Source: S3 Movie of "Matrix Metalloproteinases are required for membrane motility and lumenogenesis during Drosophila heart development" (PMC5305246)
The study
The authors use mutants, knockdown and overexpression to test what the two Drosophila matrix metalloproteinases, secreted Mmp1 and membrane-anchored Mmp2, do while the embryonic heart is built from two rows of cardioblasts (CBs), one on each side of the dorsal midline.

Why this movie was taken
It is one of a set comparing the extracellular matrix around the CBs in wildtype, mmp1, mmp2 and double mutant embryos; this one is the mmp2 loss-of-function mutant. Green is Vkg-GFP, a gene-trap fusion that reports Collagen-IV, a matrix component; CB nuclei and membranes are not separately labelled. Embryonic hemocytes can also be seen in movies of this line. Single panel, live confocal, dorsal view, posterior to the right. Each frame is a Z projection of a 20–30 µm stack (1 µm steps), one per minute for about 30 min; clock printed in frames. Scale bar 25 µm.

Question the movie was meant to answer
Where is Collagen-IV found around the CBs in an embryo lacking Mmp2, and how do its distribution and the heart rows behave over time?

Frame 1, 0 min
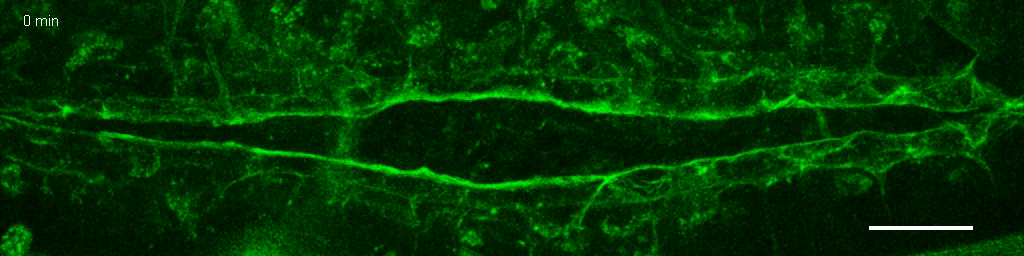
The embryonic heart is being assembled from two rows of cardioblasts (CBs), which normally migrate to the dorsal midline beneath the closing epidermis, meet their contralateral partners and seal around a lumen. Collagen-IV, made largely by hemocytes and fat body in the embryo [PMC5714436], helps build the basement membrane that supports and guides these cells. Membrane-anchored Mmp2 could trim that matrix at the cell surface, so its loss tests whether local proteolysis is needed to position Collagen-IV and let the rows come together.

At the start, the two sides are close at both ends but about 22 µm apart in the middle, so assembly is incomplete. Vkg-GFP already forms a nearly continuous cable along each side, so Collagen-IV can accumulate here without Mmp2. The cable borders the open gap directly, and a fainter second line runs about 4–7 µm lateral to it along much of both rows. That spacing fits one CB, so the cable probably coats the CBs' leading face, where the lumen will form, and the outer line their basal face, though CBs are unlabelled and the stack is projected. Posteriorly the outer matrix broadens into a meshwork, probably around CBs and pericardial cells. Thin lateral strands may be matrix on attachments such as alary muscles. Faint bands cross the gap at two places, which otherwise holds only scattered puncta. Granular lateral clusters are probably hemocytes or fat body.

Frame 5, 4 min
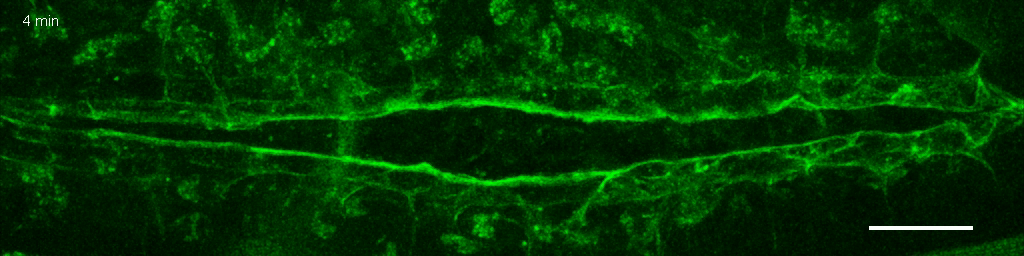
The two rows are still converging slowly without Mmp2, and the matrix travels with them. At the widest point the distance between the Collagen-IV cables falls from about 22 to 19 µm, most of it from one side advancing, while the narrower ends change little. That is below 1 µm/min, in keeping with gradual CB migration, though movement of the overlying epidermis could contribute.

Each cable keeps its continuity, kinks and lateral branch points as it shifts, so the collagen is probably anchored to the advancing tissue and carried along, with no sign of breakdown or major new deposition. The gap still holds only faint puncta.

Several granular lateral clusters reshape or appear within a minute or two while nearby filaments persist, which favours motile hemocytes over fixed fat body for those. The broader anterior band runs past both cables, so it may lie in another plane of the projection instead of bridging the rows.

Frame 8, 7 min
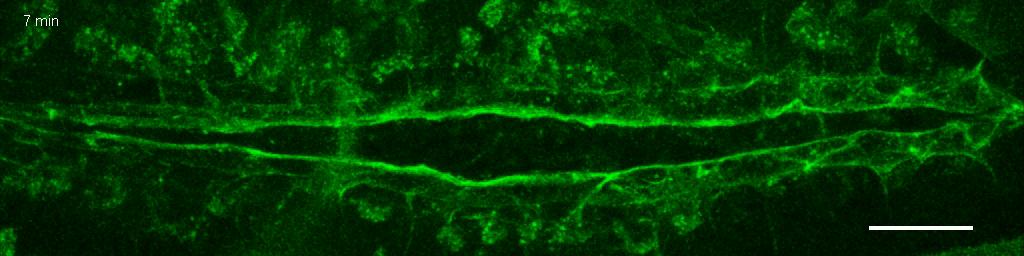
The heart rows keep closing at the same slow pace without Mmp2. At the widest point the Collagen-IV cables go from about 19 to 17.5 µm apart, roughly 0.6 µm/min. In the images nearly all of this is one cable's outward bow flattening while its partner seems to hold its position. However, the posterior junction of the two rows shifts by about 0.7 µm in the same direction, so drift or slight rolling of the embryo probably hides a comparable advance by the partner. Drift alone cannot narrow the gap. The cables stay unbroken and the gap gains no collagen, so the matrix still behaves as a coherent sheet carried by the tissue.

Beside the advancing cable, a granular cell elongates and travels about 7–8 µm in 3 minutes, first toward the cable and then anteriorly. That speed strengthens its identification as a hemocyte; its granules are probably Collagen-IV, either in secretion or taken up. A thin strand running laterally from a fan of matrix on the cable stays put as the cell moves off, so it is more likely a matrix attachment than a hemocyte protrusion.

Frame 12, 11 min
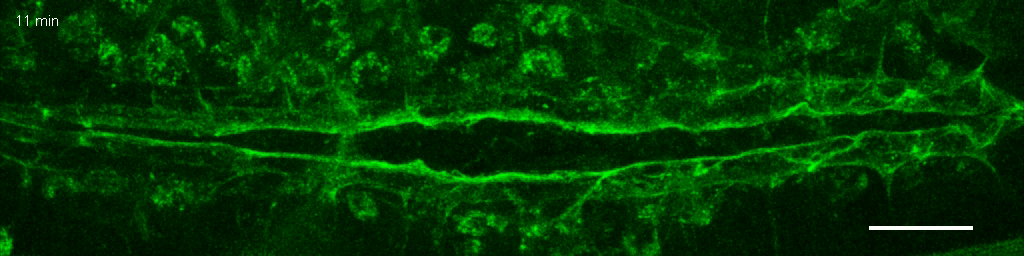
The heart rows are still closing without Mmp2, and now both sides contribute. At the widest point the Collagen-IV cables go from about 17.5 to 15 µm apart (roughly 0.6 µm/min), each moving inward by about 1 µm. The earlier one-sided advance was therefore temporary or partly drift. Convergence so far does not require Mmp2, although this movie alone cannot show whether its pace is normal.

The cables remain unbroken, but the inner edge of one becomes more scalloped by 11 min, with small projections about 10 µm apart. That could reflect uneven advance of underlying CBs, or collagen buckling as the row shifts. The lateral fan and its strand persist, supporting a stable attachment.

Granular cells beside this row stay mobile. One travels about 5 µm toward the heart in a minute, then slows and rounds into a ring of puncta around a dark centre. It is probably a hemocyte, with Collagen-IV in vesicles around its nucleus or a phagocytic vacuole.

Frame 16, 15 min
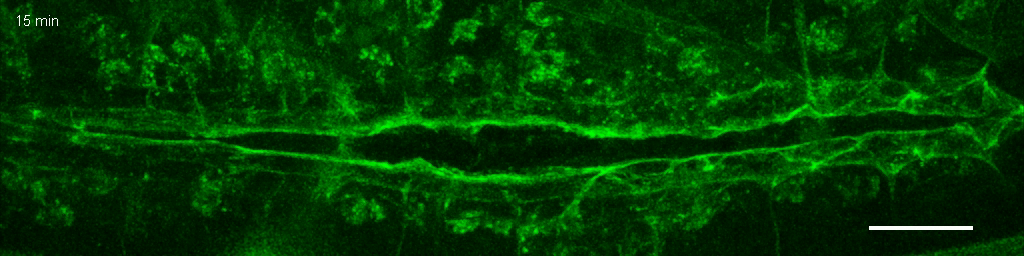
The heart rows keep converging without Mmp2, but more slowly across the middle. At the widest point the Collagen-IV cables go from about 15 to 13.5 µm apart, roughly 0.4 µm/min. The row that first led seems to do most of this, though the whole heart also shifts slightly in that direction, so the partner's share is underestimated. Behind the middle, the posterior stretch closes at least as fast, losing roughly 1.5–2 µm. Toward the anterior end the already close cables draw nearer, until they almost touch over a longer stretch. The rows therefore seem to be closing from the narrow ends inward as well as across the middle, though a projection cannot show whether CBs have made contact.

As its bow flattens, the advancing row keeps a spur of collagen a few µm long pointing into the gap, with a recess about 20 µm long and 3 µm deep just behind it. Unlike the gap's flickering puncta, both persist for several minutes. The spur probably marks matrix carried on a CB's leading edge, or a fold as the cable straightens, and no new collagen sheet forms between the rows.

Laterally, two hemocyte-like granular cells press together, then partly separate, while others reshape, without obvious new deposition on the cable.

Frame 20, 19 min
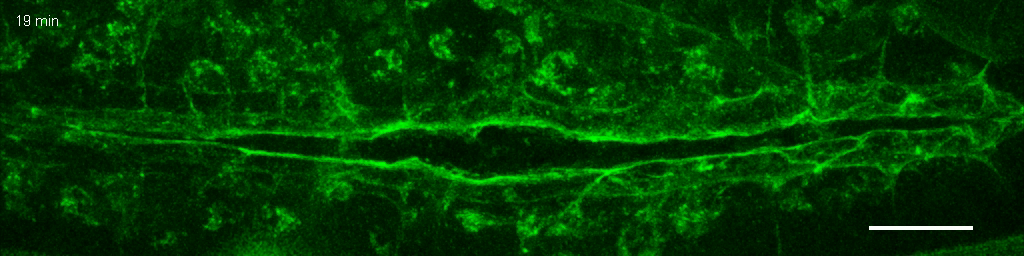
Closure of the heart rows slows almost everywhere without Mmp2 and stalls in the middle. At the widest point the Collagen-IV cables stay about 13.5 µm apart throughout. The anterior and posterior stretches still narrow, but only by about 0.5–1 µm in 4 minutes, less than before. The stall could be a pause by the CBs there. In other embryos CBs advance in forward and backward steps with a period of 1–2 min [PMC13227416], so a standstill of several minutes lasts longer than one such step.

The collagen spur remains attached and becomes more distinct, marking a step where the cable just anterior to it lies closer to the midline than the cable behind. This fits neighbouring CBs advancing unequally, or a matrix fold. The cables stay continuous, and no sheet fills the gap.

Beside the middle of the heart, two granular cells pass each other in opposite directions at about 2–3 µm/min, supporting hemocyte identity. A curved lateral strand sharpens and persists as cells reshape nearby, possibly matrix around a pericardial cell.

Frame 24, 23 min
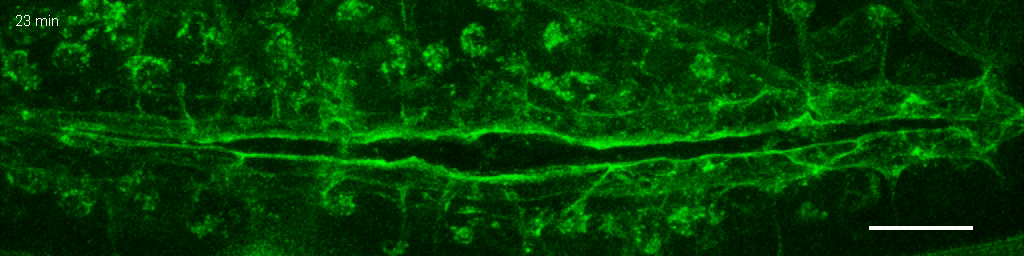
The heart rows resume closing across the middle without Mmp2, after a standstill that lasted until about 21 min. At the widest point the Collagen-IV cables go from about 13.5 to 11.5 µm apart, nearly all of it after 21 min. The row that first led again seems to do most of this, but the posterior junction of the rows drifts about 0.7 µm the same way, so both rows probably contribute.

The spur on the leading row shortens, broadens and nearly merges into the cable. The step it marked remains, because the stretches in front of it and behind it advance by similar amounts. This favours slack matrix or a small protrusion smoothing out at a lasting step between unequally advanced CBs. The cable remains continuous and no sheet fills the gap, so the collagen is apparently reshaped with the tissue without needing Mmp2.

Beside the anterior heart, a crescent-shaped granular cell glides anteriorly at about 3.5 µm/min, roughly 14 µm in all, well above the rows' pace and consistent with a hemocyte. Lateral strands shift only about 1 µm forward with the tissue as it passes, again suggesting matrix attachments, and it leaves no visible collagen trail.

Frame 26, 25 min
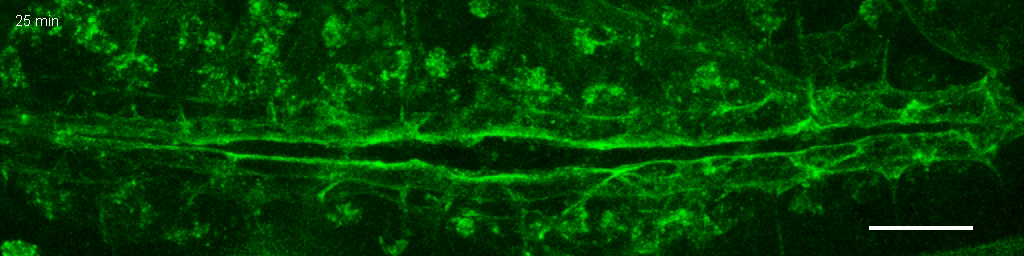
The heart rows continue to close slowly without Mmp2. At the widest point the Collagen-IV cables go from about 11.5 to 10.5 µm apart, while the narrower stretches barely change. The spur on the leading row is now just a low bump, but the step and the shallow recess behind it, nearly 3 µm deep, remain. The protrusion was therefore temporary, while the unequal advance of the row, or the matrix fold, is not. The opposite cable also keeps its step.

The oblique lateral strand behind the widest point changes from nearly straight to slightly bowed, and meets its cable about 1 µm farther posteriorly. Matrix attachments can therefore bend or shift, perhaps as tension changes with the moving row. Several thin anterior strands shorten together and the broad anterior band fades, which could be retraction but may reflect a shift out of the imaged depth.

Beside the middle of the heart, two touching hemocyte-like cells separate: one moves posteriorly and arches, the other rounds up. Neither leaves visible collagen behind.

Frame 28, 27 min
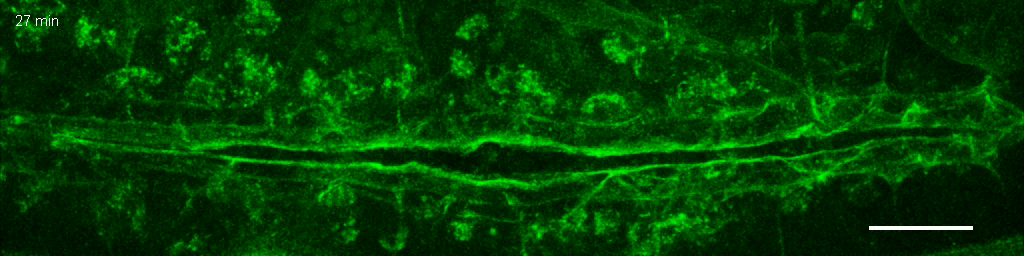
The rows hold their distance only at the widest point, without Mmp2, and go on closing beside it. There the Collagen-IV cables stay about 10.5 µm apart, but just anterior to it they go from about 8.3 to 7.2 µm, and posteriorly by up to 1 µm. Both cables also shift about 1 µm in the same direction, which looks like tissue drift. The remaining opening is therefore shortening from its ends while its centre waits, though 2 min is too short to show that the centre has stopped.

On the row that first led, the step where the spur had been stands out more sharply, with the cable arching over the recess behind it. The recess keeps its depth of nearly 3 µm, so this is a detail of a standing step, as expected if CBs there lag or the matrix is buckled. The oblique lateral strand straightens and rejoins its cable about 1 µm farther anteriorly, so its bending was reversible, or partly a shift in depth.

Two hemocyte-like cells migrate about 6 µm, one posteriorly, the other also toward the heart as its crescent becomes almost a ring. An arched cell nearby stays put. No collagen sheet fills the gap.

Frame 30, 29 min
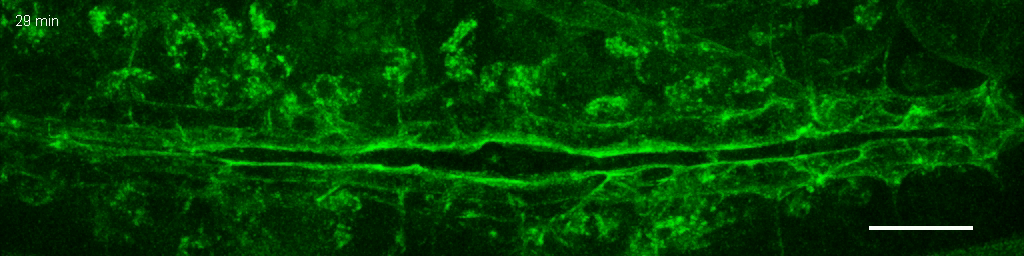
The rows barely converge over these 2 min, with the Collagen-IV cables still about 10 µm apart at the widest point and almost unchanged elsewhere. Their outlines change little too. The row that first led keeps its step, with a shallow recess behind it about 20 µm long and 3 µm deep. That is longer than one CB, so several CBs may lag there, or a stretch of matrix is slack. The recess holds only faint puncta. The partner's bow shifts by less than 0.5 µm, within measurement error.

Behind the widest point, lateral matrix still loops around dark, cell-sized spaces, possibly pericardial cells, and the oblique strand bends again.

A hemocyte-like cell beside the anterior heart travels about 7 µm toward the heart and anteriorly. Near the middle, two others come into contact and one elongates.

Over 29 min the widest gap has more than halved without Mmp2, and the anterior cables have come almost together, but the middle has not closed. Collagen-IV is still brightest in two continuous cables of nearly constant signal. The tissue along them has also lengthened by about 9%, as anterior matrix landmarks moved forward and posterior ones backward, and the cables stretched without visible breaks.

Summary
Two cardioblast (CB) rows build the embryonic heart by moving to the dorsal midline, and the Collagen-IV matrix normally helps support them. Without Mmp2, Vkg-GFP forms an almost continuous cable along each row from 0 min, with a fainter second line a CB-width lateral to it. As the rows converge, the cables travel with them without breaking, so the collagen is probably anchored to the moving tissue. The widest gap shrinks from about 22 to 10 µm by 29 min, averaging about 0.4 µm/min. One row seems to lead, but the posterior junction of the rows drifts more than 4 µm the same way, so over the whole movie both rows probably contribute similarly. Progress is uneven: the middle closes fastest at first, stands still from about 15 to 21 min, resumes, and slows again after 25 min. The anterior cables almost touch from about 15 min. One row's inner outline carries a spur (12–22 min) at a step, and the recess behind it, about 20 µm long and 3 µm deep, lasts from about 12 min to the end, as expected if CBs advance unequally or slack matrix folds. Beside the heart, granular hemocyte-like cells crawl at 2–5 µm/min. At 29 min a lens-shaped gap remains in the middle, flanked by stretches a few µm apart.

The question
The movie answers this partly. It clearly shows Collagen-IV in an unbroken cable along each row, a weaker outer line and lateral meshwork, strands, and only faint puncta in the wide gap (0, 7, 19 and 29 min). The cable borders the gap, so it is probably on the leading, pre-luminal CB face, with the outer line basal, as the authors describe for their wildtype movie. CBs are unlabelled and the stack is projected, so this is an inference. The rows carry the cables inward (compare 0, 19 and 29 min), so Mmp2 is not essential for the accumulation or for substantial convergence. In the wildtype movie of the set the gap goes from about 21 to 11 µm in the same time, so this mutant embryo is not clearly slower, although the authors describe migration as delayed in their movie of labelled mmp2 CBs. One embryo per genotype, at imperfectly matched stages, cannot settle speed or collagen amount. In their double mutant the cables look fainter and patchier and the gap closes less, but gain may differ. The movie ends before the rows could seal and form a lumen.

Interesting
1. The rows close unevenly, with a standstill of about 6 min in the middle and a lasting step and recess on one row (19, 25, 29 min). CBs may be less well coordinated without Mmp2, but the wildtype movie also shows local steps, and normal CBs take forward and backward steps with a period of 1–2 min [PMC13227416]. The unevenness is fairly certain, its cause is not. Test: label CB membranes and nuclei, and track both rows in many wildtype and mutant embryos, correcting for drift.

2. The collagen cable bends and smooths without visible breakage while the tissue along it lengthens by about 9% from front to back. Lateral strands bend as the row moves. It may be a flexible sheet under changing tension, and untrimmed matrix could add slack. Confidence is moderate for deformation, low for tension. Test: laser-cut cables or strands and compare recoil between genotypes, and photobleach Vkg-GFP to measure turnover.

3. Hemocyte-like cells pass beside the heart without leaving a visible collagen trail (23–29 min), and the cable's signal stays nearly constant. Hemocytes supply most embryonic Collagen-IV and deposit it locally, with little diffusion [PMC5714436], so most of the cable may have been laid down before the movie began. Confidence is good for motility, low for lack of delivery. Test: combine a hemocyte marker with photoconvertible Collagen-IV, or ablate hemocytes at different stages.

